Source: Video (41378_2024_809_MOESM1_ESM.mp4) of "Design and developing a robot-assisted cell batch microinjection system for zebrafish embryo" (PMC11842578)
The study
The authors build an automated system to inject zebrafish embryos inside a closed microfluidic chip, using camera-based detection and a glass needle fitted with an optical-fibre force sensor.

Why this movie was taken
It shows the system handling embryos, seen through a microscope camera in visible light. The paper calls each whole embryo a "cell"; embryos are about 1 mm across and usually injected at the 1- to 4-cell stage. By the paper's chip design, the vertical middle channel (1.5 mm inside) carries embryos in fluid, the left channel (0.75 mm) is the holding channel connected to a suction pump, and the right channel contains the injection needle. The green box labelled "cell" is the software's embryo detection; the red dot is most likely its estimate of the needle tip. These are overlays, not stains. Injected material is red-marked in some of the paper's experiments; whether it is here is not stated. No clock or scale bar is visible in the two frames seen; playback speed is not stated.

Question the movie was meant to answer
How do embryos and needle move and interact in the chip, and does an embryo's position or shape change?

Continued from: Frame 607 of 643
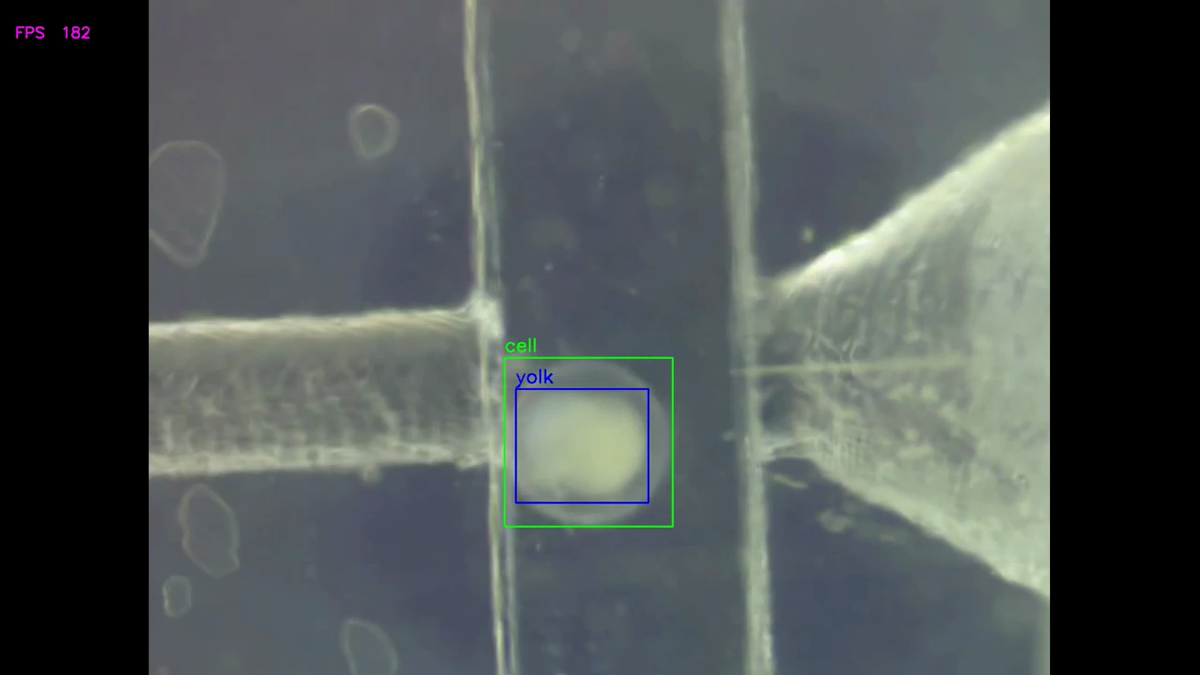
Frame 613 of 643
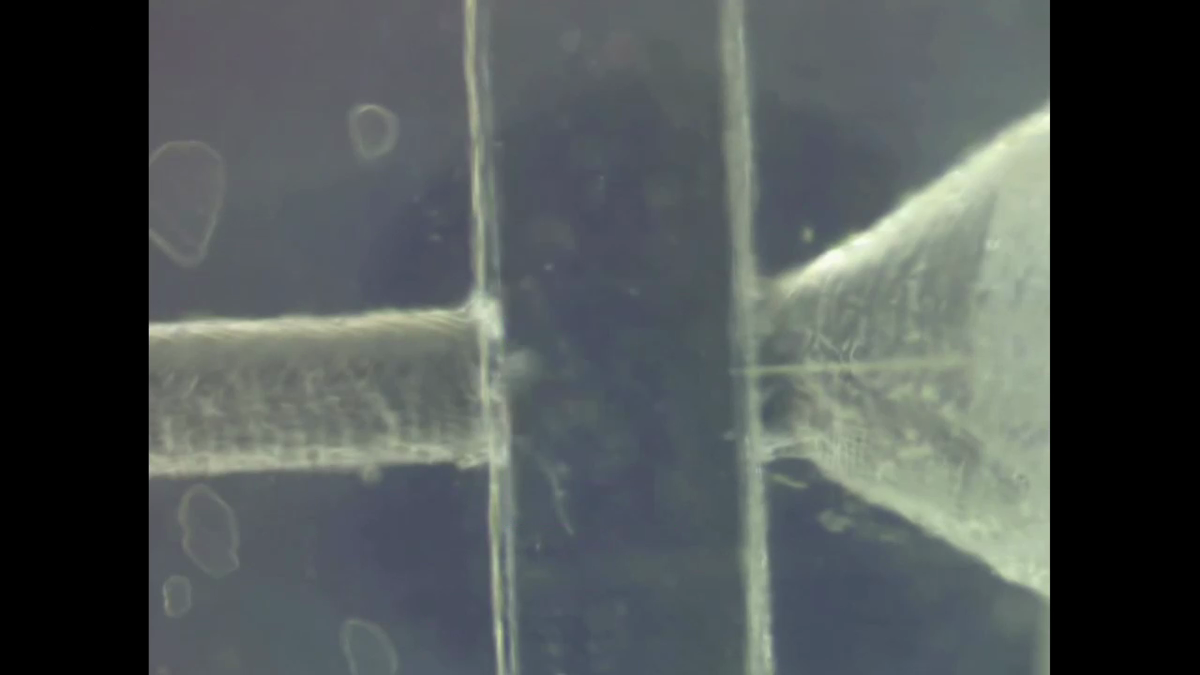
The zebrafish embryo reverses its slow drift and is flushed out of view onward along the middle channel, leaving at the end opposite the one it entered by. It speeds up from near rest, passing the holding mouth and the needle's line without stopping, so renewed forward flow is probably carrying it and suction no longer captures it. This is the direction of its original delivery, and would clear the site for another embryo, though where it goes is not shown. The needle stays at the channel wall, and the embryo leaves freely, with no tether to it.

While it can be resolved, the paler lobe keeps facing the holding side and the yolk the needle side, so the embryo travels with little rolling. The inner body's lengthening along the channel is motion blur, not deformation.

No yolk trail or collapse shows as it leaves. A faint strand beside the wall and a pale tuft at the holding mouth stay behind; both were in place before the embryo arrived, so they are older debris rather than shed material. The embryo leaves looking grossly intact, but delivery, a small leak and survival remain untested here.

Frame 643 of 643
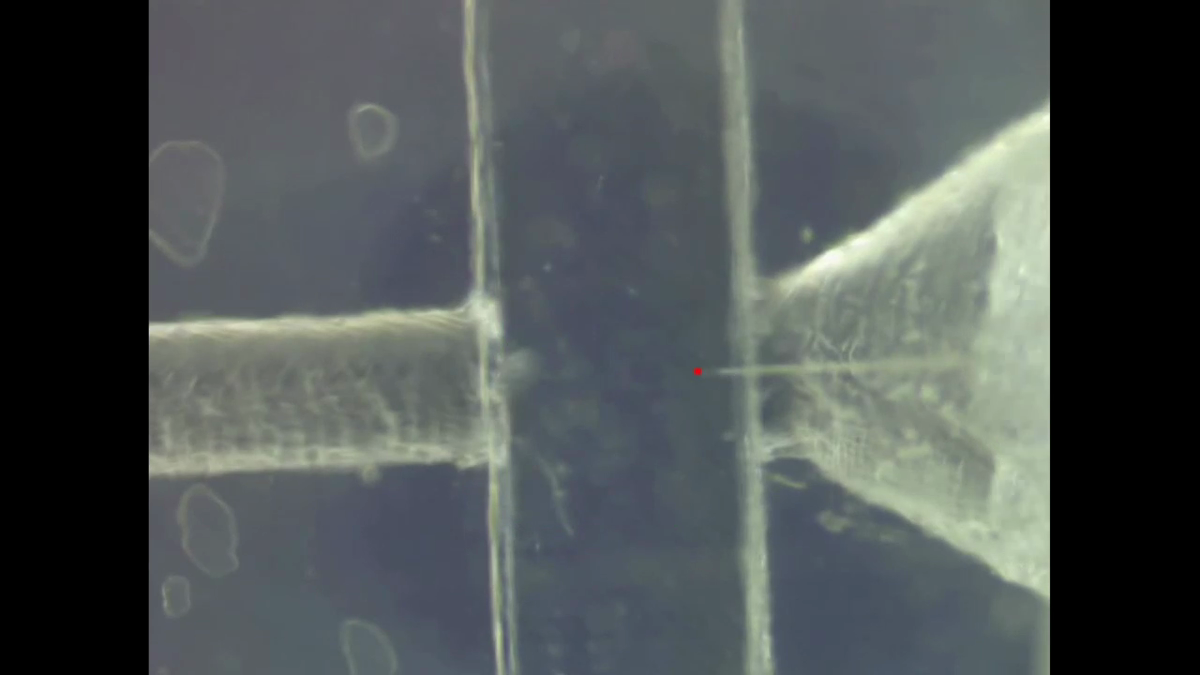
The zebrafish embryo does not return, so the movie ends with no way to follow healing, cleavage or survival. The liquid boundary in the needle channel is nearly still, so the flow that carried the embryo off has probably largely died down. The pale tuft at the holding mouth and the strand beside the wall neither drift nor spread, as expected of the stuck debris that was there before the embryo came; neither is evidence of leaked yolk.

The needle stays at rest, then advances about 0.1 mm, mostly at the very end, into empty liquid, perhaps resetting for the next embryo. The tip marker sits roughly 0.1 mm ahead of the visible shaft, so my earlier depths inside the chorion may be too large by about that much.

Across the movie, flow and suction moved and turned the embryo, while the needle probably deformed its yolk for a time. Penetration is likely, but delivery and viability remain unproven.

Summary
Flow positions a zebrafish embryo, suction holds it against a narrower mouth, and the needle works against that grip. The movie has no clock, so times are frame numbers. The embryo, a yolk and paler lobe (probably blastodisc or early blastomeres) inside a round chorion, enters at frame 1 and overshoots the mouth by frame 51. A bubble then pushes it about, with a brief reversal from 133. Suction drains gas by 291, and liquid flow brings the embryo back by 295 and seats it by 349.

The needle marker advances inside the embryo's outline between 349 and 433 while gas surrounds the embryo. Liquid returns from the entry side by 501, and the yolk now tapers toward the shaft. The shaft stays until about 565, then leaves quickly; its end is clear of the chorion by about 573. The yolk rounds up and the embryo comes free by 583. Onward flow removes the embryo by 613, at the end opposite its entry. The tuft and strand near the mouth are present from frame 1, so both are older debris.

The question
The movie answers partly. Position clearly changes: flow carries and rolls the embryo (1–295), suction seats it (295–349), it resists gas surges (433–493), and it is released around needle withdrawal, mostly after the shaft end is visibly free and as liquid moves into the needle channel (565–583).

Shape changes little. The chorion stays round wherever it is clearly seen, with slight compression possible at 393. The yolk tapers at 501 and recovers by 583. From 501 to 565 the shaft is crisp outside the chorion but only a faint streak over the yolk, so it lies inside the embryo or beneath it, not in front. Together these make penetration likely. However, gas hides the advancing tip, and the marker leads the visible shaft by about 0.1 mm at rest and lags it during withdrawal. No injected material is seen, so delivery is unproven. The embryo leaves without gross rupture, but survival is untested.

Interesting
1. The yolk stays tapered until the shaft has left, then rounds up (573–607). This could be elastic recovery by the yolk cell's cortex and membrane. I am moderately confident, since rolling or liquid flow could contribute. Force readings synchronised with side-view imaging, with and without actin inhibition, would test it.

2. The paler lobe turns with flow, then stays on the mouth side, leaving yolk toward the needle (295–493). If it is blastodisc, orientation could matter by cargo: in other work streaming carries yolk-injected mRNA and morpholinos into the cells, but apparently not DNA [PMC6322765]. I am confident of the turning, less so of the lobe's identity. Membrane-labelled embryos injected at several orientations with labelled RNA or DNA would show whether orientation affects uptake.

3. Gas surrounds the seated embryo, probably with residual liquid wetting it (367–493). Drying or capillary load could stress it, but I see no lasting damage and am unsure. Comparing survival and cleavage timing after gas-exposed, fully wet and uninjected handling would separate gas effects from injection injury.

